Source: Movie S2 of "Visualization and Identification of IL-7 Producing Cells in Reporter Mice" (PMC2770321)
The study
The authors made BAC transgenic mice in which the fluorescent protein ECFP is driven by the Il7 promoter and, lacking a signal peptide, should stay inside the cells that make it. They use the mice to look for cells producing the cytokine IL-7, which T cells need to survive.

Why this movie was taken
Central memory CD8 T cells depend on IL-7 and are known to home to bone marrow, which can be imaged through the skull of a living, anaesthetised mouse. OT-1 x RAG-/- T cells were turned into central memory cells in culture, labelled with CFSE (green) and injected intravenously into reporter mice 24 h and 2 h before imaging. ECFP reporter cells are blue to cyan; vessels are red (Texas Red dextran given intravenously). Two-photon microscopy, single panel; by the methods, 4 planes 3 µm apart over 154 x 154 µm, one stack per minute. The caption gives 40 min; the printed clock runs from 0 to about 35 min in the usable frames. Scale bar 20 µm. White ellipses are drawn-on annotations.

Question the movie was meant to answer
Where are the injected T cells relative to the reporter cells and vessels, and how do their positions change over time?

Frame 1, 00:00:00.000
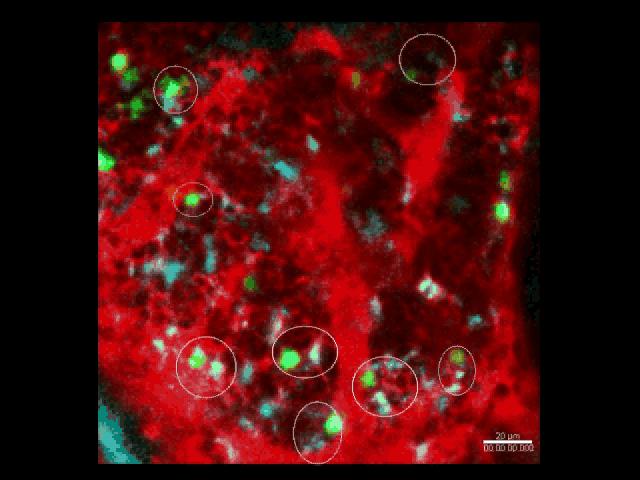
This is living skull marrow, where blood flows through wide, thin-walled sinusoids between islands of packed haematopoietic cells. Dextran fills broad branching channels and also faintly outlines unlabelled round cells, probably because some has leaked through the permeable sinusoid walls into the interstitium.

The ECFP cells, with an active Il7 promoter, are small, often elongated or irregular bodies scattered through the parenchyma and along vessel edges. This fits stroma, the main marrow IL-7 source in other work, though shape alone cannot prove identity. The broad smooth band at one corner is more likely second-harmonic signal from bone collagen.

Central memory CD8 T cells enter from sinusoids and, as known elsewhere, use IL-7 receptor signalling to sustain Bcl-2 and survive. The movie asks whether they stay near the producers or merely pass by. ECFP marks the source, not the secreted cytokine.

The CFSE-labelled T cells have already reached the marrow. Most are compact, rounded and about 6–8 µm wide; several touch an ECFP cell or lie within one or two cell diameters, and others border vessels. Reporter cells are common enough that some proximity could be chance. One dye marks both injections, so 24 h residents and 2 h arrivals look alike, and one frame cannot show motility.

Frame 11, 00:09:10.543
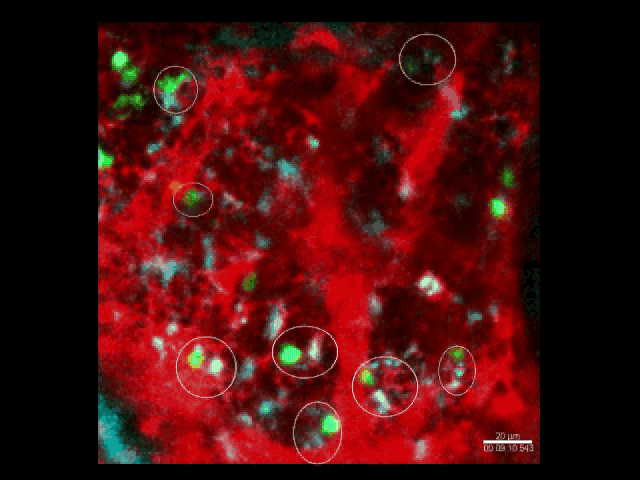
Most central memory T cells are holding position in the marrow. Over nine minutes the bright rounded ones shift by about 0.5–2 µm, close to the 1 µm of tissue drift, and those touching or near ECFP cells keep the same neighbours. T cells crawling through lymph nodes average more than 10 µm/min in other work [PMC4865483], a path of about 90 µm in this time. Adhesion to stroma or sinusoid wall, perhaps through VCAM-1 and CXCL12, could hold them, but neither is labelled here.

A few are slowly active. A dim CFSE-positive body overlying a dextran-filled channel creeps almost 4 µm along it past an encircled T cell, while a nearby ECFP body stays put; this is probably a T cell crawling on the sinusoid wall. The T cell at the lower sinusoid margin closes on its ECFP neighbour, from about 10 to 8 µm between centres. The T cell cluster touching a reporter cell lengthens its arm from about 7 to 9 µm, consistent with local probing.

One T cell in the upper sinusoid is still there at 1:19 and gone by 2:37, with dextran filling its place. Surrounding cells barely shift, so release into blood is more likely than loss of focus, though the departure itself is not caught. Another T cell dims in place; an ECFP cell nearby also fades, so a small focal shift may contribute there.

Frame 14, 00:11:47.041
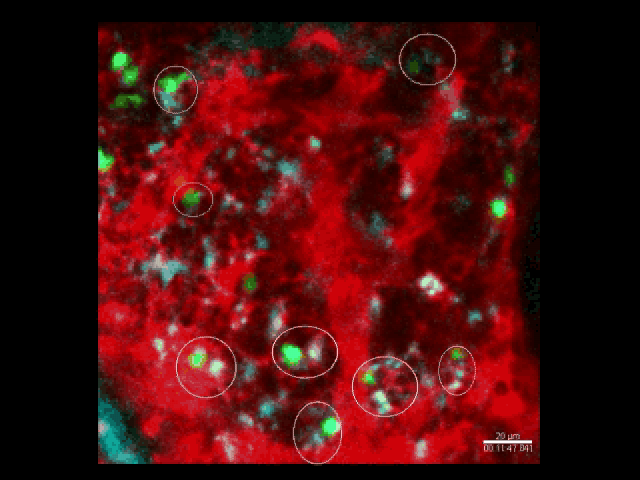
Most central memory T cells still hold their places in the marrow. In the further two and a half minutes the bright rounded cells mostly move about 1 µm or less, no more than expected from tissue movement and measuring error, though one beside a reporter cell shifts by nearly 2 µm. Each keeps its reporter-cell neighbour or its place by a vessel, which favours sustained retention over a brief pause.

The clearest movement is in the sinusoid: the dim CFSE-positive body advances another 3 µm or so along the dextran-filled channel, now about 7 µm from where it began. Cells carried by blood would leave within seconds, so this slow, directed creep fits a T cell crawling on the vessel wall, although its faintness leaves its identity uncertain. The T cell at the lower sinusoid margin also edges closer to its ECFP neighbour, to about 7 µm, and overlaps less with the dextran.

The T cell cluster touching an ECFP cell keeps its arm pointing the same way while its body stays put. The dimmer group nearby now looks flatter, though overlapping cells and focus could contribute.

Dextran strengthens across the upper sinusoidal region and becomes patchier in the central channel. Passing blood cells, which exclude dextran, or a slight focal shift could explain this; flow cannot be measured at this sampling.

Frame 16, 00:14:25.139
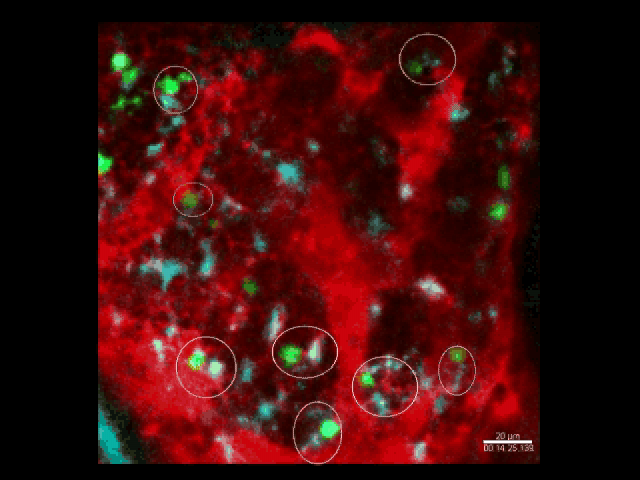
Most central memory T cells remain in place. Over another two and a half minutes most bright ones shift by about 1 µm, much of it a step shared with the tissue, and they keep the same ECFP-cell neighbours, so these pairings have now lasted more than 14 minutes, long enough for sustained access to local IL-7.

The tissue has probably shifted slightly in depth. Dextran falls by about 15% across the whole field, most strongly over the upper sinusoidal region, one large ECFP cell sharpens and another T cell loses most of its overlapping ECFP-channel signal, all in one step. Vessel closure would not do this everywhere at once, and ECFP is too stable for promoter shutdown to dim it this fast.

The "arm" on the T cell cluster touching a reporter cell now looks like a small separate body, and the dim group nearby has broken into several spots. This weakens my earlier reading of probing: these may be neighbouring cells or CFSE-bearing fragments cut at a different depth. The faint CFSE spot below one dim T cell is stronger now, but it was already faintly there by about four minutes, so it is not a new arrival.

The dim CFSE body in the sinusoid has moved on a little, to about 8 µm from its start, so its creep continues through the depth change.

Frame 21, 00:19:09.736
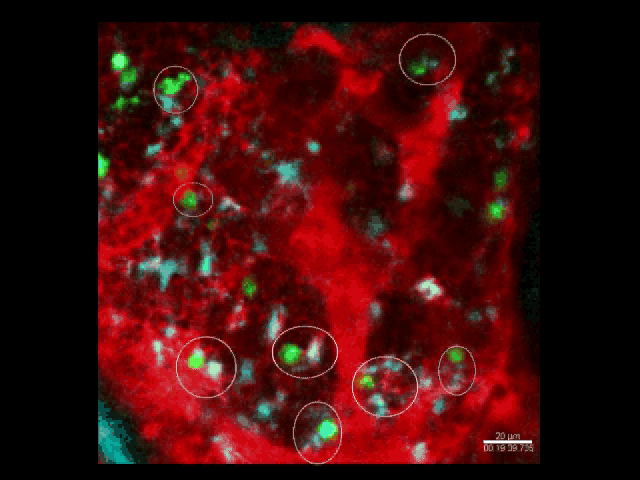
Most central memory T cells are still retained at their sites. In just over five more minutes the bright rounded ones shift by only about 1 µm, partly shared with neighbouring ECFP cells, so net displacement is far below crawling speed. The main T cell–reporter pairings have now lasted more than 19 minutes, as expected if adhesion holds both within one niche, although adhesive ligands and IL-7 signalling remain unseen.

The dim CFSE body in the dextran-rich channel now lies just above an encircled T cell and has stopped. It is the same body that began beside this T cell: it crept about 11 µm in some 18 minutes, roughly 0.6 µm/min, then held still across the last time points. A T cell crawling along the sinusoid wall and then arresting fits this best, but no crossing of the wall is seen.

The dim T cell in the upper parenchyma brightens and now lies about 6 µm from its ECFP neighbour, after more than 12 µm in the first minutes. Slow approach is possible, but a cell coming into focus would also brighten and shift.

The "arm" on the T cell cluster touching an ECFP cell looks joined to the body again, so my separate-body reading is unsettled: a flexing protrusion and a closely apposed neighbour both fit. One T cell brightens while another beside a reporter cell dims, consistent with a slight further depth shift.

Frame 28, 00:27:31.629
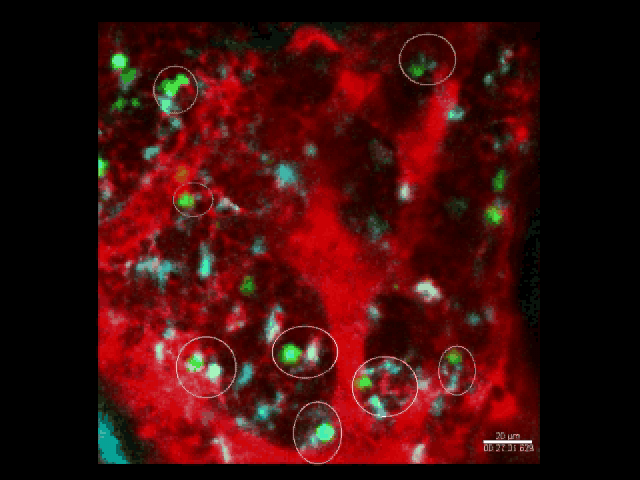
The central memory T cells remain in their marrow positions, so the main T cell–reporter pairings have now lasted over 27 minutes. The bright T cells shift by no more than about 2 µm in eight minutes, and neighbouring ECFP cells drift by about 1 µm, so little of this need be crawling. Sustained adhesion still fits best, although quiescent cells or physical confinement among packed marrow cells could also hold them.

The dim CFSE body in the sinusoid, which crept along the vessel in the first 18 minutes, has not moved since, so its arrest has now lasted about nine minutes. It stays within the dextran-rich channel; firm adhesion to the wall is a likely reason, but no exit into the parenchyma has followed.

The "arm" on the T cell cluster beside an ECFP cell stays joined and keeps its direction throughout, neither extending nor retracting clearly. This favours a stable protrusion or a tightly apposed neighbour over active probing.

ECFP-channel signal inside some bright T cells probably reflects spectral overlap or an overlapping reporter cell, since the donor OT-1 cells should not carry the transgene. Dextran in the central sinusoid changes by only a few per cent and its width is much the same, so the vessel stays filled without clear dilation.

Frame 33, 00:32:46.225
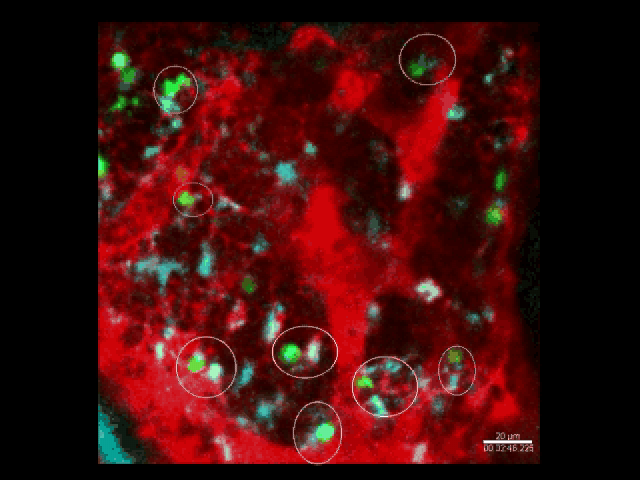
The central memory T cells stay lodged in the marrow, and the main T cell–reporter pairings have now lasted more than 32 minutes. In five more minutes the bright T cells move by about 1 µm or less, and none clearly leaves its ECFP neighbour or its vessel. Such long residence would suit cells drawing on a short-range survival cytokine, but random proximity among abundant reporter cells remains possible, and IL-7 uptake is not shown.

In the pair near the bone, the ECFP-channel patch on one edge of the T cell keeps the offset it has had since the start, about 3 µm from the T cell's centre. Signal made or taken up by the T cell should fill the cell, so this fits a closely apposed or overlapping reporter cell better. One reporter cell in the parenchyma shows branching arms, consistent with a stromal cell, though not proof.

The sinusoids stay filled with dextran. In the central one the average barely falls, by 5% or less, while a small dark gap lies in its middle. A blood cell that excludes dextran would leave such a gap, and a depth shift could too; neither implies a change in vessel calibre. The dim CFSE body in the neighbouring channel is still arrested.

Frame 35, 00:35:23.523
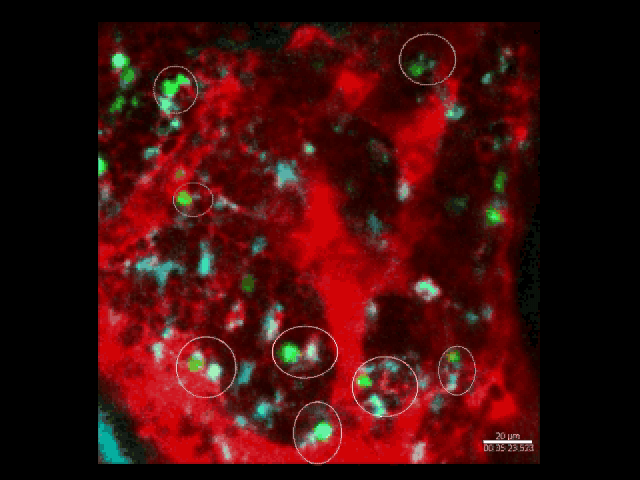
Most central memory T cells end the movie close to where they began: over 35 minutes, the main T cell–reporter pairings persist. In these last two and a half minutes the bright T cells shift by about 1 µm or less, little more than the tissue drift of about 0.5 µm. Their retention is clear, but "adhesion" in my earlier notes was an inference, since immobility does not show what holds them.

Over the whole period a few differ. The dim CFSE body that crept about 11 µm along a sinusoid is still where it stopped by about 18 minutes. The T cell at the lower sinusoid margin has moved about 4 µm beyond drift and now lies about 5 µm from its ECFP neighbour, centre to centre, about half the starting distance. This could be slow migration toward the reporter cell or along the vessel, with some contribution from focus.

The ECFP cell at the tip of the central sinusoid keeps the star shape it has shown since about 20 minutes, which fits perivascular stroma; a depth change probably exposed its arms rather than the cell growing them.

Dextran in the central sinusoid is slightly brighter again. The upper-right sinusoid becomes patchier, with a faint ring about 9 µm wide, possibly a blood cell excluding dextran.

Lasting proximity would allow repeated IL-7 access; dependence on these producers remains untested here.

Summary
Marrow sinusoids deliver circulating central memory T cells to parenchyma where scattered cells keep the Il7 promoter active. In other work, IL-7 signalling sustains Bcl-2 in T cells, so lodging near producers should aid survival. At 0 min the injected T cells are already in the marrow, several touching or within a few cell diameters of ECFP cells. One T cell in the upper sinusoid is present at 1:19 and gone by 2:37, probably released into blood. The other bright T cells stay through 35 min.

Tissue drift totals nearly 2 µm. Once it is removed, most bright T cells are displaced by about 2 µm or less over 35 min, no more than many ECFP cells. The exceptions are slow. A dim CFSE-positive body creeps about 11 µm along a dextran-filled sinusoid in the first 18 min, then stops. The T cell at the lower sinusoid margin moves about 4 µm. A third shifts similarly, but mostly around a depth change near 14 min, when dextran falls by about 15% across the field. The arm on one T cell cluster lengthens slightly early and then persists unresolved. Adhesion probably retains the T cells, but it is not shown.

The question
The movie answers this partly. Injected T cells sit beside or within about 13 µm of reporter cells, and several also border dextran-filled sinusoids (0 min). Comparing 0, 11:47, 19:39, 27:31 and 35:23 shows that most keep the same neighbours and vessel position, with little net movement, so retention over 35 min is clear.

Preference for reporter cells is not shown. ECFP cells are abundant, the ellipses select particular pairs, and there is no randomised-position comparison in this single thin field. The companion Movie S1 shows the same field and is no independent control. No T cell is seen crossing a vessel wall in this movie, contact cannot be proven over several planes, the two injections are indistinguishable, and neither IL-7 delivery nor dependence on it is visible. Distances follow the printed scale bar, which implies a wider field than the methods state, so they may be nearly 20% too large.

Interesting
1. One CFSE-positive body behaves like a T cell crawling and then arresting in a sinusoid: about 0.6 µm/min for 18 min, then still beside an encircled T cell, while neighbouring ECFP signal stays put. Its identity is uncertain because it is dim, so confidence is moderate. Full-depth imaging with endothelial labelling and VCAM-1 or CXCR4 blockade would test whether this is a step before exit.

2. Two T cells seem to close on reporter cells. In the lower sinusoid pair, centre separation falls from about 10 to 5 µm over 35 min, mostly before 14:25. In the upper-right pair it falls from about 13 µm to 6 µm by 19:39 and then holds. This could be slow attraction; confidence is low to moderate because the reporter outlines and focus also change. Drift-corrected deep stacks, with CXCR4 blockade, would test it.

3. Some "reporter" bodies look pale, with signal in several channels throughout. They may be autofluorescent macrophages or cells that took up dextran, so some may not be IL-7 producers. In other work, an IL-7 fate reporter marked only CD45-negative stromal cells in marrow [PMC12855473]. Confidence is moderate; spectral imaging of non-transgenic littermates and macrophage staining would test it.

4. Dextran outlines packed cells on one side of the central sinusoid, while islands on the other side stay dark for 35 min. Sinusoids may differ locally in leakiness, affecting T cell entry. Confidence is low, since depth or tissue composition could explain it; imaging from the moment of dextran injection, with endothelial labelling, would test it.

